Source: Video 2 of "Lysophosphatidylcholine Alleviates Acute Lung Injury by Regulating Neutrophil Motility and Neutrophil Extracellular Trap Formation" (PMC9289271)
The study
The authors test how 18:0 LPC affects neutrophil functions, including migration, phagocytosis and extracellular trap formation, in inflammation induced by lipopolysaccharide (LPS) in mice, and in human neutrophils.

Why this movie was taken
It belongs to a pair of phagocytosis movies, one with and one without 30 µM LPC. The file has no treatment label, so which condition this is remains unsure. Mouse bone marrow neutrophils on a fibronectin-coated dish were given pHrodo Green E. coli BioParticles, which fluoresce green in acidic compartments such as phagosomes. The results text says LPS was present; the methods do not mention it. Left panel: merged transmitted light and green. Right panel: green channel alone, labelled GFP. Widefield fluorescence microscope. The printed clock reads 01:00:00 to 02:00:00, apparently h:min:s, probably counted from particle addition. The scale bar is unlabelled in the movie; it is 20 µm in the related figure.

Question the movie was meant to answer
Do the neutrophils take up the particles under this condition, and how does the green signal change over time?

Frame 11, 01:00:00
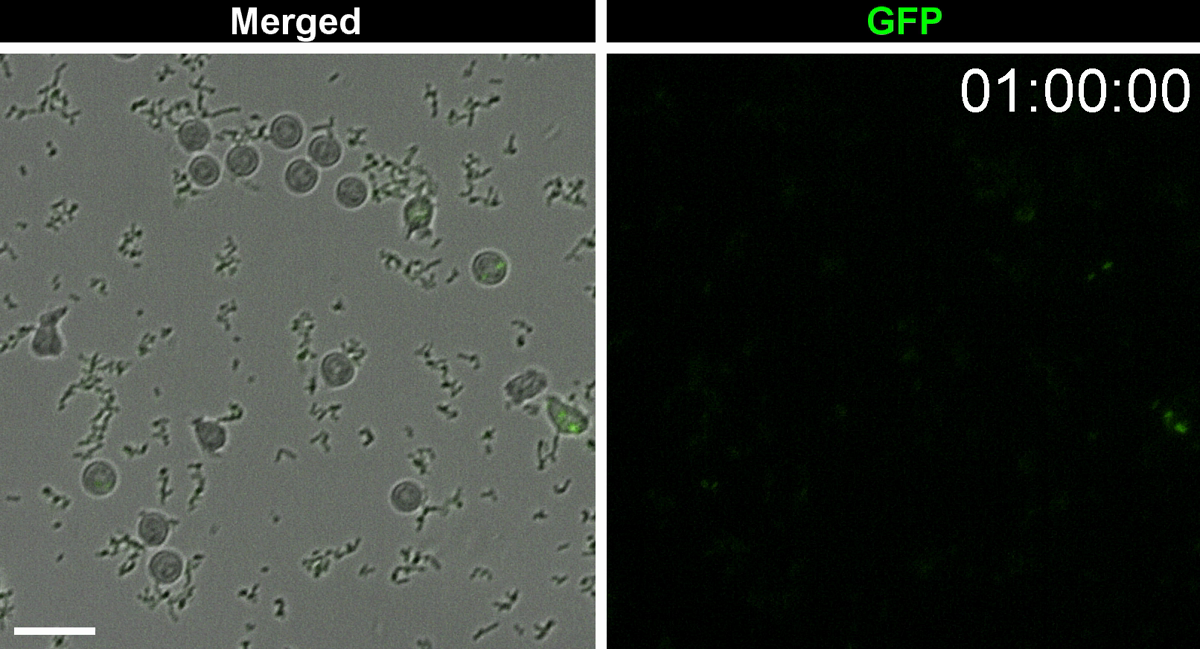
Mouse bone marrow neutrophils, treated with LPC according to the movie's opening title, share a fibronectin-coated surface with killed E. coli, their phagocytic prey. A neutrophil normally grips a bacterium through surface receptors, extends actin-driven membrane around it and seals it into a phagosome, which then fuses with granules. Proton pumps can acidify that compartment, but in other work the neutrophil oxidase consumes protons and keeps phagosomes neutral or alkaline (PMC7829662), reaching a mean maximum near pH 8.5 in mouse neutrophils that had eaten yeast (PMC4401748). The pHrodo signal therefore reports acidification after uptake, and may lag behind engulfment or miss it. The movie asks how many LPC-treated cells reach that step and how fast.

At one hour, uptake appears to be under way in only a few cells. Most of the roughly eighteen neutrophils are round and dark in the pHrodo channel, so they are probably weakly adherent or not yet polarized, although several touch bacterial clumps. A few are elongated or irregular, suggesting active spreading or crawling. The elongated cell at the field's edge holds the brightest puncta, probably several acidified phagosomes, and an elongated cell beside the crowded round group has a fainter signal. One round cell has two puncta, and another has fainter ones, so a cell that is round now may already have eaten. Plentiful clumps outside the cells stay nearly dark, as expected at neutral pH, so prey is not limiting.

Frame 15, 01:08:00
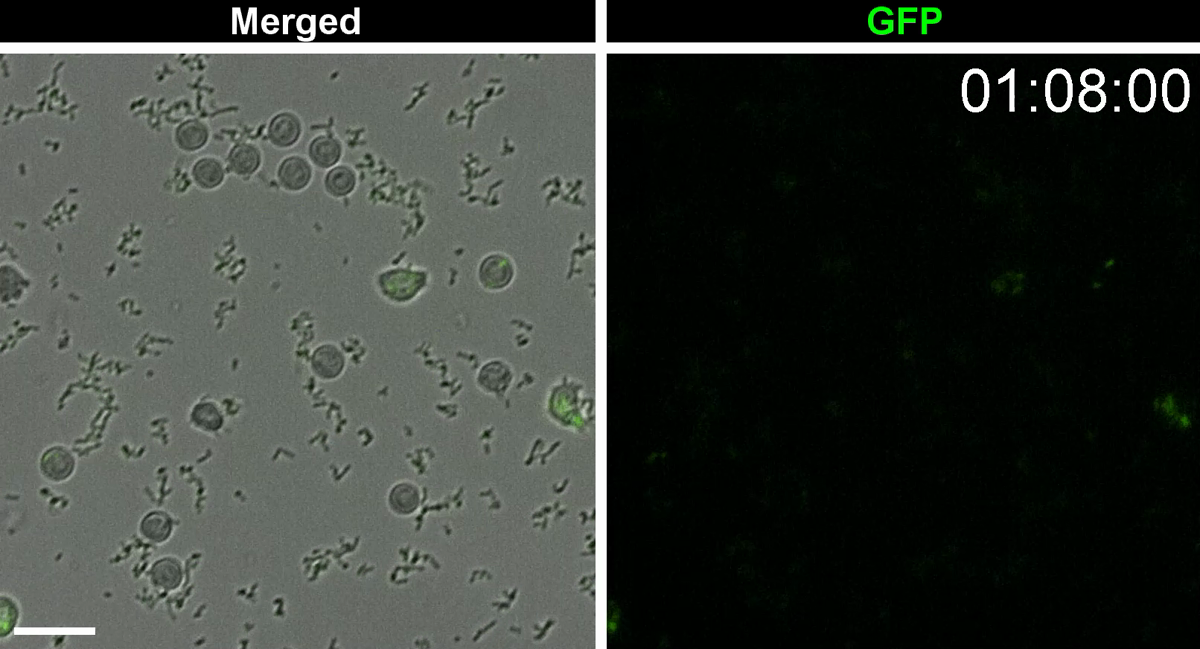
One neutrophil has cleared a clump of bacteria. The cell beside the crowded group crawled about 17 µm into a neighbouring clump, which was gone by 01:08 while the cell looked larger and more granular. It probably engulfed several bacteria in succession, using actin both to advance and to wrap its prey. Its pHrodo signal roughly doubled between 01:02 and 01:06 as a cluster of puncta appeared, then held to 01:08, so at least some phagosomes probably acidified within minutes. Gathering dimly fluorescent prey into one place could explain part of the rise. A string of bacteria left behind suggests uptake was incomplete.

The brightest cell kept its puncta while changing shape, so a loaded neutrophil can stay motile. The round cell with two puncta gained no clear signal, and most of its round neighbours stayed dark beside prey. Uptake therefore seems limited by each cell's activation or adhesion. Another labelled cell entered at the field's edge, but its uptake happened out of view.

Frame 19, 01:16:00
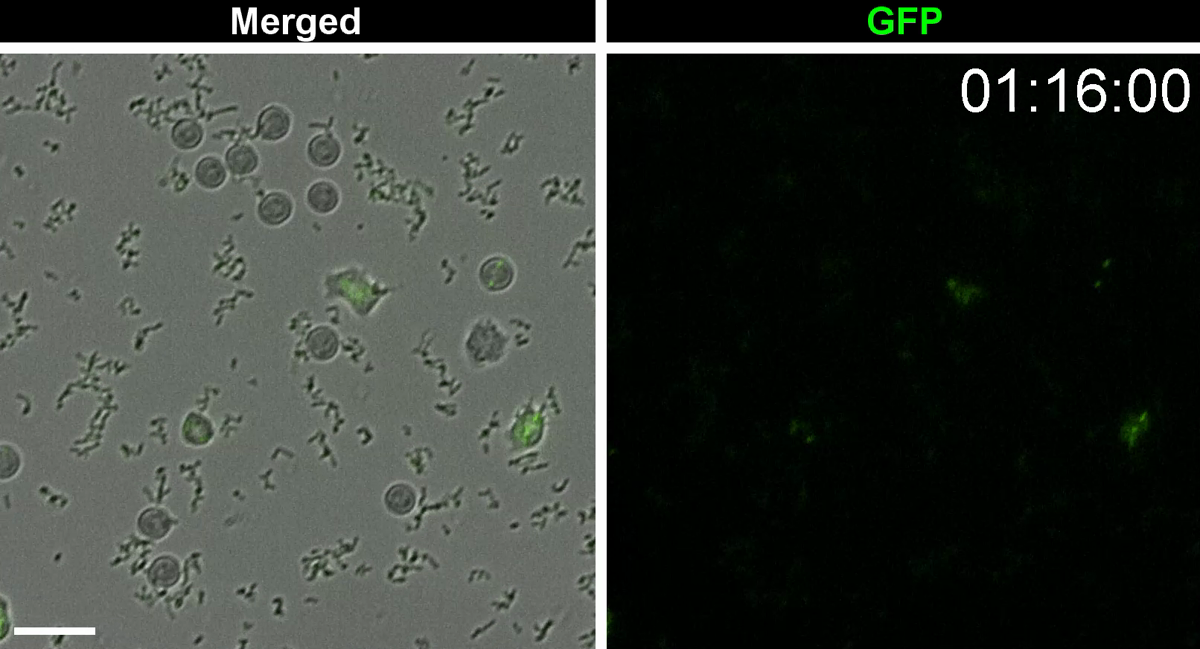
Another neutrophil has reached the acidification step. The dark, irregular cell beside the bacterial strings shifted shape and position until 01:12, then became more compact and held several pHrodo puncta by 01:14, still present at 01:16. The near-simultaneous onset suggests that several phagosomes acidified within minutes. No clear engulfment is visible, so the bacteria may have been eaten earlier, with the oxidase perhaps delaying acidification.

The two strongly labelled cells each crawled roughly 12 µm, extending irregular protrusions and carrying their puncta as a cluster. Phagosome cargo evidently does not disable the actin machinery for migration, and the central cell's total signal rose by about 45% as it crawled, so its phagosomes are still acidifying or it is still eating.

A third cell moved, spread and became ruffled yet stayed dark, so adhesion and motility alone do not guarantee a pHrodo signal; it may have eaten without acidifying, or not eaten. Another dark cell deformed briefly at 01:12, then rounded up. The round group loosened without polarizing, probably drifting on weak adhesions, and the round cell with two puncta gained none.

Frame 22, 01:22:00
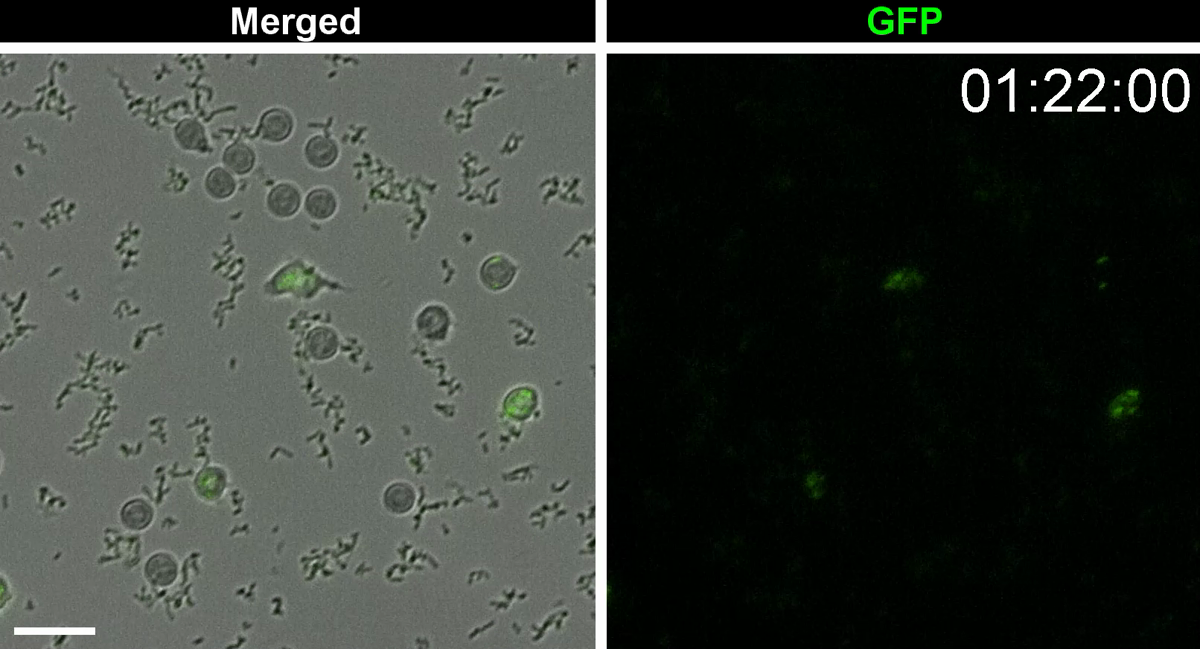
Between 01:16 and 01:22 the loaded neutrophils keep crawling while their pHrodo signal grows; no further cell gains a clear one. The central loaded cell travels about 15 µm and by 01:22 is clearly polarized, its phagosome cluster in the advancing body and a thin tail behind. That fits actin protrusion at the front and probably myosin-driven retraction at the rear, and it strengthens the view that cargo does not stop migration. Its total signal rises by about a quarter.

The most recently labelled cell elongates, crawls about 14 µm toward the lower round pair, then rounds up. Its total signal grows by about 60%, which tighter packing of the puncta cannot supply, so more phagosomes are acidifying or existing ones are becoming more acidic. The brightest cell also becomes compact, with only about a tenth more signal. The round cell with two puncta is unchanged.

The ruffled dark cell retracts, crawls about 14 µm away from a neighbouring clump that remains, and rounds up still dark, so contact and motility did not produce detectable acidified uptake. In the round group, one cell touching bacteria repeatedly deforms, perhaps an early sign of activation. The round cell with the faintest puncta drifts out of view.

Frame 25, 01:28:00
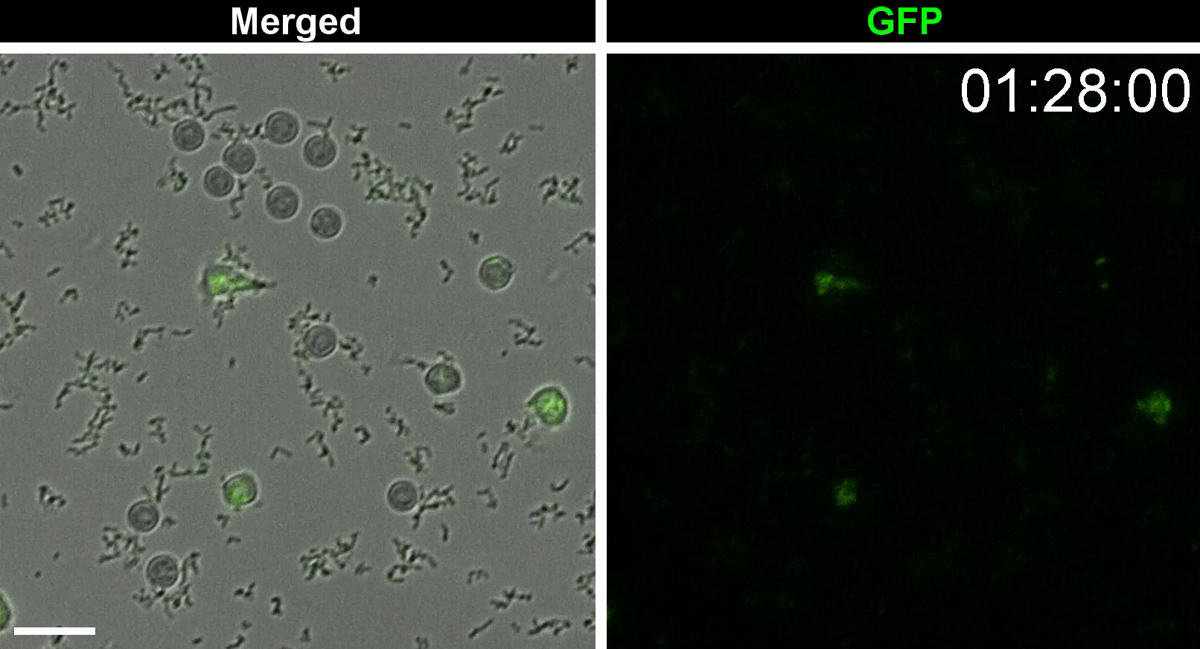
A previously dark neutrophil now seems to be starting to acidify prey. The motile cell beside the central bacterial string, probably the earlier ruffled one, crawls about 14 µm into that string and is irregular at 01:26. It rounds up by 01:28, when much of the string is no longer visible, either engulfed or hidden beneath it. A faint pHrodo spot, barely detectable at 01:26, is clearer by 01:28. If those bacteria were just eaten, acidification began within minutes, without a long oxidase-imposed delay, though dim prey gathered together could add signal. Its earlier darkness therefore was not a fixed inability to feed.

The central loaded cell rounds briefly, repolarizes and crawls about 17 µm into another string. Its phagosomes spread from the front toward the tail and its total signal rises by about a third, suggesting continued foraging or further acidification, but new uptake is not resolved.

The other two strongly labelled cells move about 7 µm; the lower one's signal grows by about half, the brightest one's by little more than a tenth. The deforming cell in the round group is round again and dark, weakening the case for its activation.

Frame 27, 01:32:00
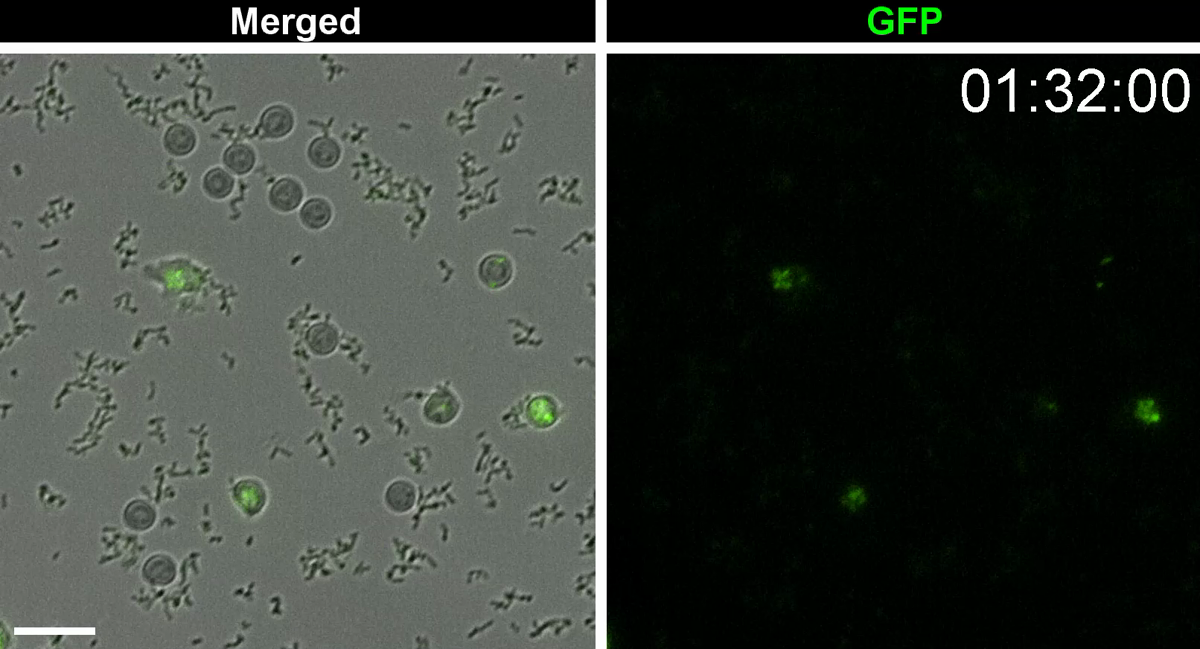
No further neutrophil reaches detectable acidification in this interval; the cells that have already fed go on handling prey. The newly labelled cell crawls about 7 µm, and its faint pHrodo spot travels with it, so the signal belongs to this cell rather than to bacteria on the dish. The ground it vacates looks clear, which makes bacteria hidden beneath it less likely and favours engulfment or carriage at its surface. Its signal rises but is still only about a fifth of the brightest cell's, so few phagosomes have probably acidified.

The central loaded cell rounds at 01:30, gathering in its phagosomes, then spreads again and advances about 11 µm in all. Its total signal is about the same at 01:32 as at 01:28. Several bacteria stay at its rear, and some appear to have shifted with it, probably bound to the membrane without being engulfed. Binding and uptake may therefore be separate steps.

The brightest cell elongates, then compacts. Compaction can tighten its puncta, but its total signal also grows by about a quarter, which points to further acidification. The round cell keeps its two puncta unchanged, and the round group stays dark and only drifts.

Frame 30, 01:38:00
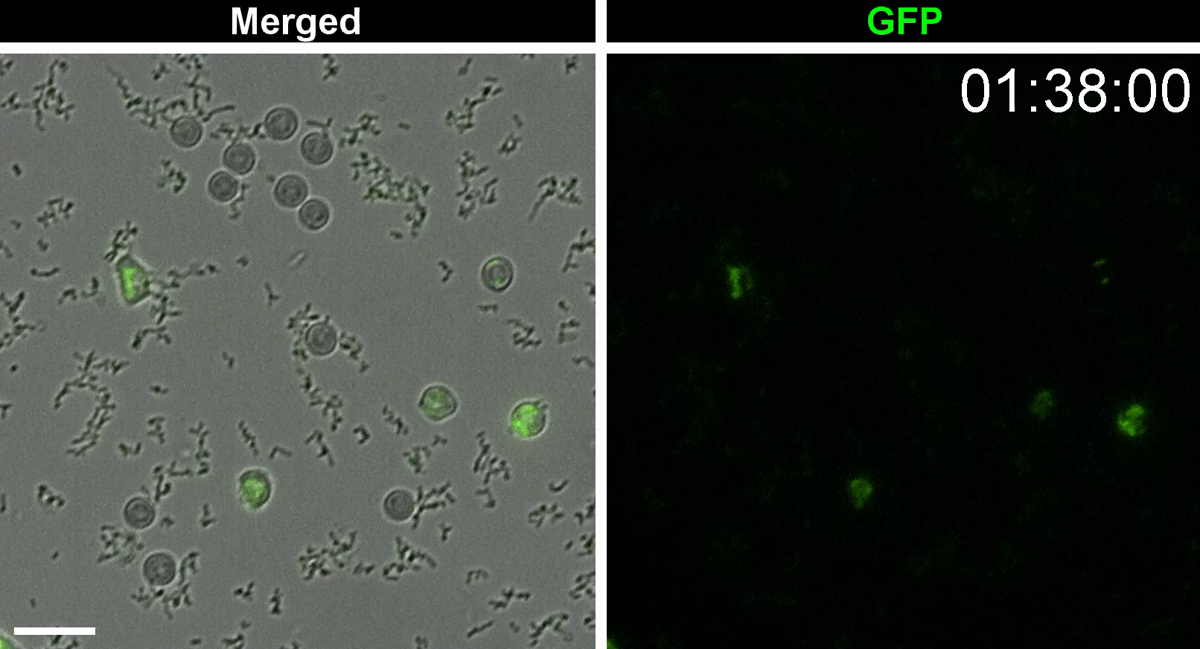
The most recently fed neutrophil is advancing through phagosome acidification. Its single faint pHrodo spot of 01:32 becomes several by 01:34 and a broader, brighter patch by 01:38, its total signal nearly doubling while the cell shifts only about 2 µm. With so little crawling, collection of distant prey is a weaker explanation. Bacteria held at its rim gather at one pole by 01:36 and are no longer visible at 01:38, so it is probably still eating. Phagosomes formed since about 01:28 are probably acidifying one after another over roughly ten minutes, as proton pumping overtakes oxidase proton consumption.

The brightest cell edges about 4 µm onto bacteria that were touching its side; most are no longer visible there by 01:38, probably eaten, though some may be hidden or carried on its surface. Its puncta separate and its total signal rises only about a tenth, so most of any new prey has not detectably acidified.

The central loaded cell crawls about 12 µm to another clump, its signal steady, leaving part of its earlier string behind, which supports incomplete uptake. The round group still stays dark beside prey.

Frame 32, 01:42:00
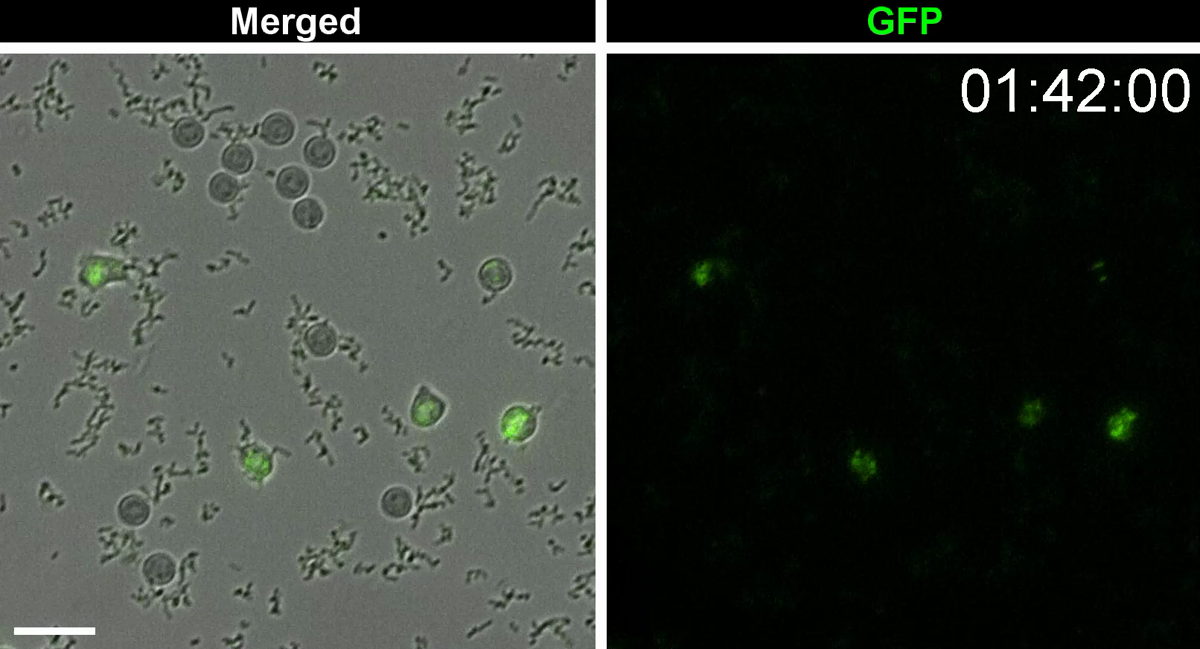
No further neutrophil reaches detectable acidification, but three of the four strongly labelled cells go on brightening as they forage. The most recently fed cell becomes pear-shaped and shifts about 3 µm, and its total signal climbs by about 40%, so its acidification is continuing at a similar pace.

The lower loaded cell advances about 6 µm into a bacterial clump. By 01:42 it is irregular, with bacteria around its edge, and its puncta are spread out and separately visible. It is probably extending actin-driven protrusions around new prey, but engulfment is not resolved. Its total signal rises by about a fifth; spreading alone would separate its phagosomes without adding to the sum. The brightest cell gains about a tenth and carries small particles, probably bacteria, on its rim, again suggesting binding without uptake.

The central loaded cell barely moves until 01:40, then crawls about 7 µm and elongates. Its phagosomes pass from a band across the cell into a compact cluster at the advancing end while its total signal stays level, so crowding rather than further acidification explains the concentrated signal here.

The round cell with two puncta bulges briefly at 01:40 and holds a bacterium on its rim, but gains no clear signal; its dark neighbours remain dark beside prey.

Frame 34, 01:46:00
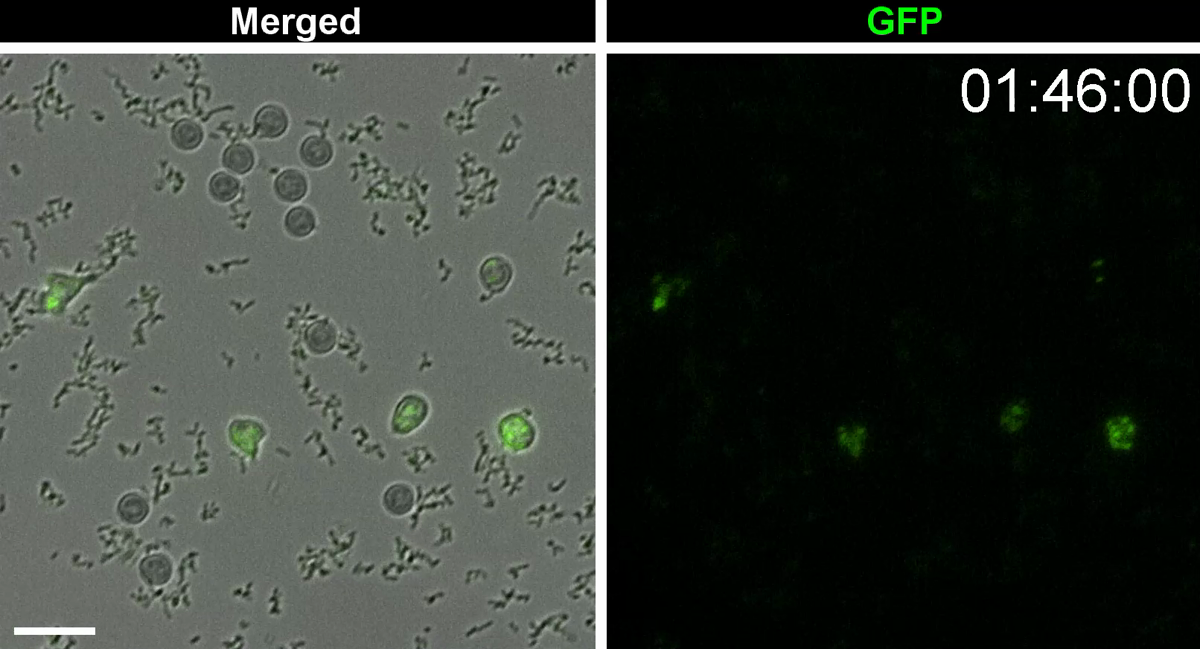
No further neutrophil reaches detectable acidification; the loaded cells go on foraging and rearranging their phagosomes with almost no change in total signal. The central loaded cell crawls about 11 µm and stretches out, with its brightest cluster at the advancing end and fainter phagosomes trailing toward the rear. A bacterial string now extends from that rear, probably stuck to it or simply left behind, so prey contact still does not guarantee uptake.

The lower cell moves about 7 µm out of its clump, briefly elongated, then compact. The bacteria around its edge are mostly no longer visible and the vacated ground is largely clear, favouring engulfment or carriage at its surface. Its pHrodo signal does not brighten, so any new phagosomes may still be near neutral.

The most recently fed cell shifts about 4 µm and touches a small clump at 01:44, but does not eat it: by 01:46 the clump has been displaced a few micrometres and lies against a neighbouring one, probably shoved aside by the advancing cell. Even an active feeder can thus meet prey without engulfing it. Its signal holds nearly steady over these four minutes. The brightest cell rounds up and its puncta spread more widely, while rim particles remain bound. The round cell with two puncta bulges slightly again, perhaps early protrusion; the round group stays dark.

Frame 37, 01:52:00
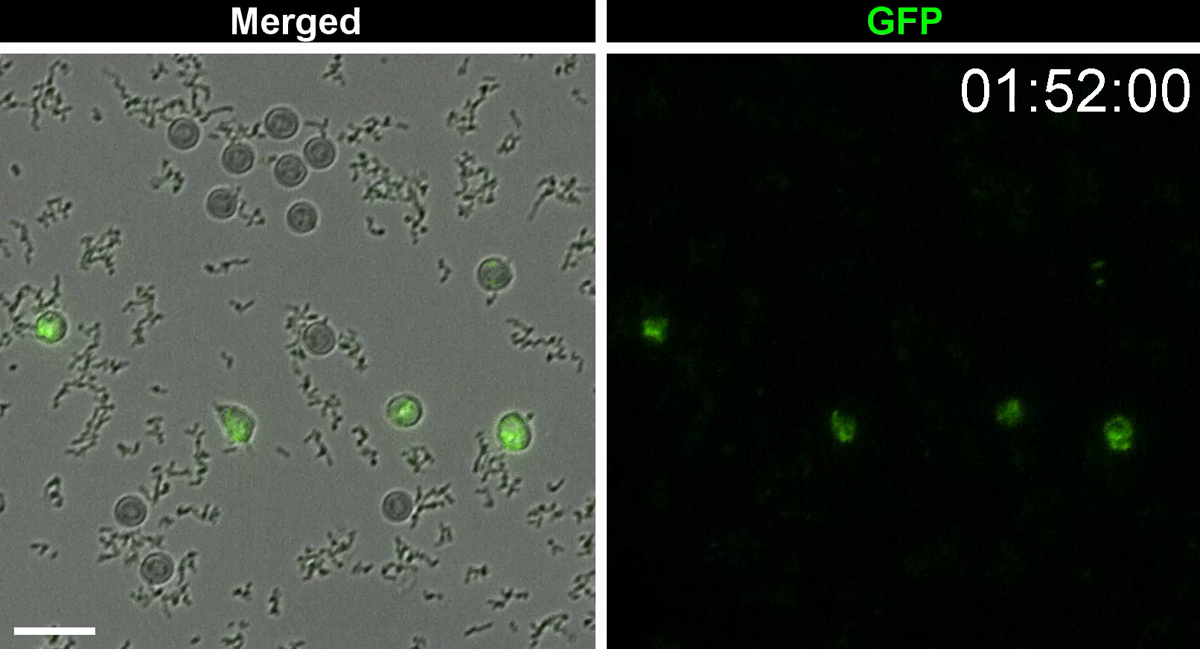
No further neutrophil reaches detectable acidification, but the signal inside most loaded cells climbs again, even as two of them pause in a rounded state. The central loaded cell crawls about 9 µm away from its bacterial string, still irregular at 01:48, then rounds up by 01:50 and stays put. Its trailing phagosomes are gathered into one compact cluster, which explains the concentrated pattern, but its total signal also rises by roughly a quarter, so further acidification is likely as well. Much of the string is left behind, with bacteria still around its edge, so abundant contact again leaves prey uneaten.

The most recently fed cell is round from 01:48, and its total signal grows by roughly 30%, mostly by 01:50. Compaction alone would not raise the sum, so its phagosomes are still acidifying without visible new prey. The lower cell shifts about 4 µm, compacts at 01:50, then forms a pointed extension, either a new protrusion or a tail; its signal rises about 15%. The brightest cell retains its puncta and rim-bound particles with little added signal.

The round cell with two puncta has lost its bulge without gaining clear signal, weakening the earlier suggestion of early protrusion. The round group only drifts and stays dark, even where one cell now lies closer to bacteria.

